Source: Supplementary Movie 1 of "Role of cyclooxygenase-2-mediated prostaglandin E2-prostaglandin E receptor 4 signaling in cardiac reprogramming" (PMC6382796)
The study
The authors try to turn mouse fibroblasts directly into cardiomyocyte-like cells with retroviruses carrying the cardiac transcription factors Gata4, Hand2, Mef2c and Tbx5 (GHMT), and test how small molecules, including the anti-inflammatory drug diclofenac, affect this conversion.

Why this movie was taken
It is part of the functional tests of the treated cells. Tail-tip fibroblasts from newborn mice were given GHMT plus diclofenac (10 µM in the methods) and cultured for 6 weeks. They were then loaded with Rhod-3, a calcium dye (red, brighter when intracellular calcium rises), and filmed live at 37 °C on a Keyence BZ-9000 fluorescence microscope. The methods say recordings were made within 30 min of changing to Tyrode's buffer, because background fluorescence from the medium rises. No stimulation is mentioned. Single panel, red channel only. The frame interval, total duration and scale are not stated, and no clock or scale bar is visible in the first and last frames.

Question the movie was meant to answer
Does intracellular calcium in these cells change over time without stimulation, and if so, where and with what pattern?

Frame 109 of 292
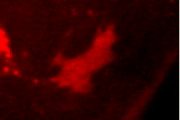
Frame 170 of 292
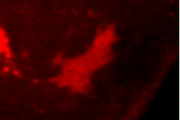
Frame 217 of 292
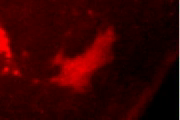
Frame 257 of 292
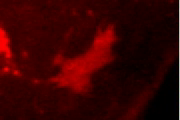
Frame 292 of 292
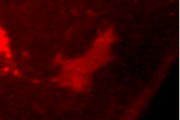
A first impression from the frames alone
The tip misses one full release, then fires alone out of turn. In the frames, the rise peaking near 234 fills the body but leaves the far tip near rest. At 242 the tip is bright while the shaft is near its resting level. The kymograph through the narrow end shows an extra band near 242-246 that is strongest toward the tip and fades toward the shaft, the reverse of the usual order. In heart cells, store refilling and recovery of release channels set when a site can release again. The inference is that each region keeps its own recovery clock: the rested tip could fire while the recently active shaft could not. This argues against a single whole-cell voltage pacemaker for these events. It happens once in this movie.

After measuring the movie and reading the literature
Cell tip skips one calcium wave, then fires
In one fibroblast turned heart-like cell, one of 16 calcium waves died before the cell's narrow tip, and about 0.7 seconds later the tip fired its own wave, which died on its way back; why is not known.

The sequence is real but was seen once, in one cell. The separate regional clock proposed for it was testable in part, and the test went against it. Voltage and store calcium were not recorded.

What is seen: this heart-like cell makes 16 large calcium waves. The tip responds fully in 14, weakly in one, and not in the wave starting at frame 231, which weakens through the neck (0.22 in bin 3, 0.10 at the tip's base, 0.05 at the far tip). At frame 242 the tip lights first. Its front moves slowly back, shrinks and stops by mid-shaft, covering about a third of the cell. Focus, movement and background are steady. The tip is not strictly alone: a small spot in the broad part lights at 243, as it also does at 42, 143 and 264.

What recovery explains: the failed and the weak wave follow the two shortest pauses among 15. Seven small releases start sooner after a whole wave than 15 large ones do (p 0.005), though two cases break any fixed limit.

What it does not explain: if each region kept its own clock, the tip's own waiting time should predict its response best. The time since the last whole wave does better (rho 0.87 against 0.61). The neck answered fully at 251 only 7.5-10 frames after its own tip-born release, whereas the shaft refused the tip wave after 13-14 frames, having accepted another after 10-11. The tip was full after 14.3 frames once and absent after the same wait at 231. Supporting the clock is one fact: the tip fired after its longest wait, 23 frames. I put variable spread limited by incomplete recovery at about 80%, but a separate regional clock as the cause at about 30%; a shared whole-cell state with local chance release is at least as likely.

Against one voltage trigger: a uniform trigger would not give a tip-only front, and ordinary waves also travel. But a small depolarisation firing sensitive sites is not excluded, and related GHMT cells slow under an L-type blocker (PMC4579788).

The paper plots six regular beats from this cell (Fig. 2g), matching about the first 114 frames, and counts oscillating cells; its supplements add no calcium figure. Partial waves and refractory limits are known in heart cells (PMC9687412). What remains new is one example in one reprogrammed cell.

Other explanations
These concern the cause and are weighed against the 30% for separate regional clocks.

(a) Shared whole-cell state (total store filling, cytosolic calcium, or membrane excitability) setting how well any wave spreads, with random local release at the tip: about 40%. For: whole-wave interval predicts tip size best; the wave at 251 was full everywhere despite different local histories. Residual calcium (0.04-0.05) before 114 may have helped it spread. Against: does not by itself explain why the tip was the site at 242.

(b) Chance propagation failure plus chance spontaneous release: about 15%. For: single sequence. Against: interval relations.

(c) Subthreshold depolarisation lighting two sensitive sites: about 10%. For: tip at 242 and broad-part spot at 243 with dark shaft between. Against: the spot also fires without the tip (42, 143, 264). Untested without voltage.

(d) Separate overlapping or coupled cell at the tip: about 4%. For: it can fire alone. Against: graded fronts both ways and one continuous GFP outline.

(e) Focus, motion or splice artefact: below 1%.

Contributing, not exclusive: shape mismatch. A narrow tip driving a widening shaft would weaken the 242 front; it does not explain failure at 231 towards the narrower end.

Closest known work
NEAREST: PMC9687412 (opened, passages), a review of cardiac calcium cycling: a hierarchy of sparks, mini-waves, whole-cell waves and oscillations, with release-channel refractoriness important for waves. Same: partial waves limited by recovery. What is left as new: one recorded example of a missed tip then a tip-born reverse wave in a GHMT/diclofenac-reprogrammed cell.

PMC3429053 (opened, passages): atrial-cell model where colliding waves end and refractory sites limit spread. Model only.

PMC6062622 (opened, passages): rat trabeculae; unstimulated release waits out a refractory time after a beat. Between cells, not within one.

PMC4579788 (opened, passages): GHMT-based iCMs; nifedipine lowers transient frequency, so the membrane contributes. No subcellular failure in passages read.

PMC6800441 (opened, passages): GHMT iCMs counted for calcium oscillation; no within-cell pattern in passages read.

PMC3069979 (opened, passages): hiPSC cardiomyocytes, cell-wide rhythmic transients in 96 of 96 cells, needing L-type influx; contrast case.

PMC9012521 (opened, keyword search gave no match).

Not opened: PMC6107030, PMC3563653, PMC8706945.

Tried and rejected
Focus or motion artefact: rejected. Repeated frames: none. Strict local refractory clock: rejected. Fixed whole-cell delay threshold: rejected, because releases at 100 and 112.5 break it. Interval-speed relation: rho 0.67, p 0.007, but 0.52, p 0.07 without the waves at 114 and 231, so treated as weak. First blob detector normalised to dim background gave many false blobs outside the cell; replaced by an absolute threshold. Movie 2 as a calcium replicate: not possible. My first submission gave local recovery too much weight, because its strongest correlation (rho 0.85) used the whole-wave interval, not the tip's own wait; corrected after a check.

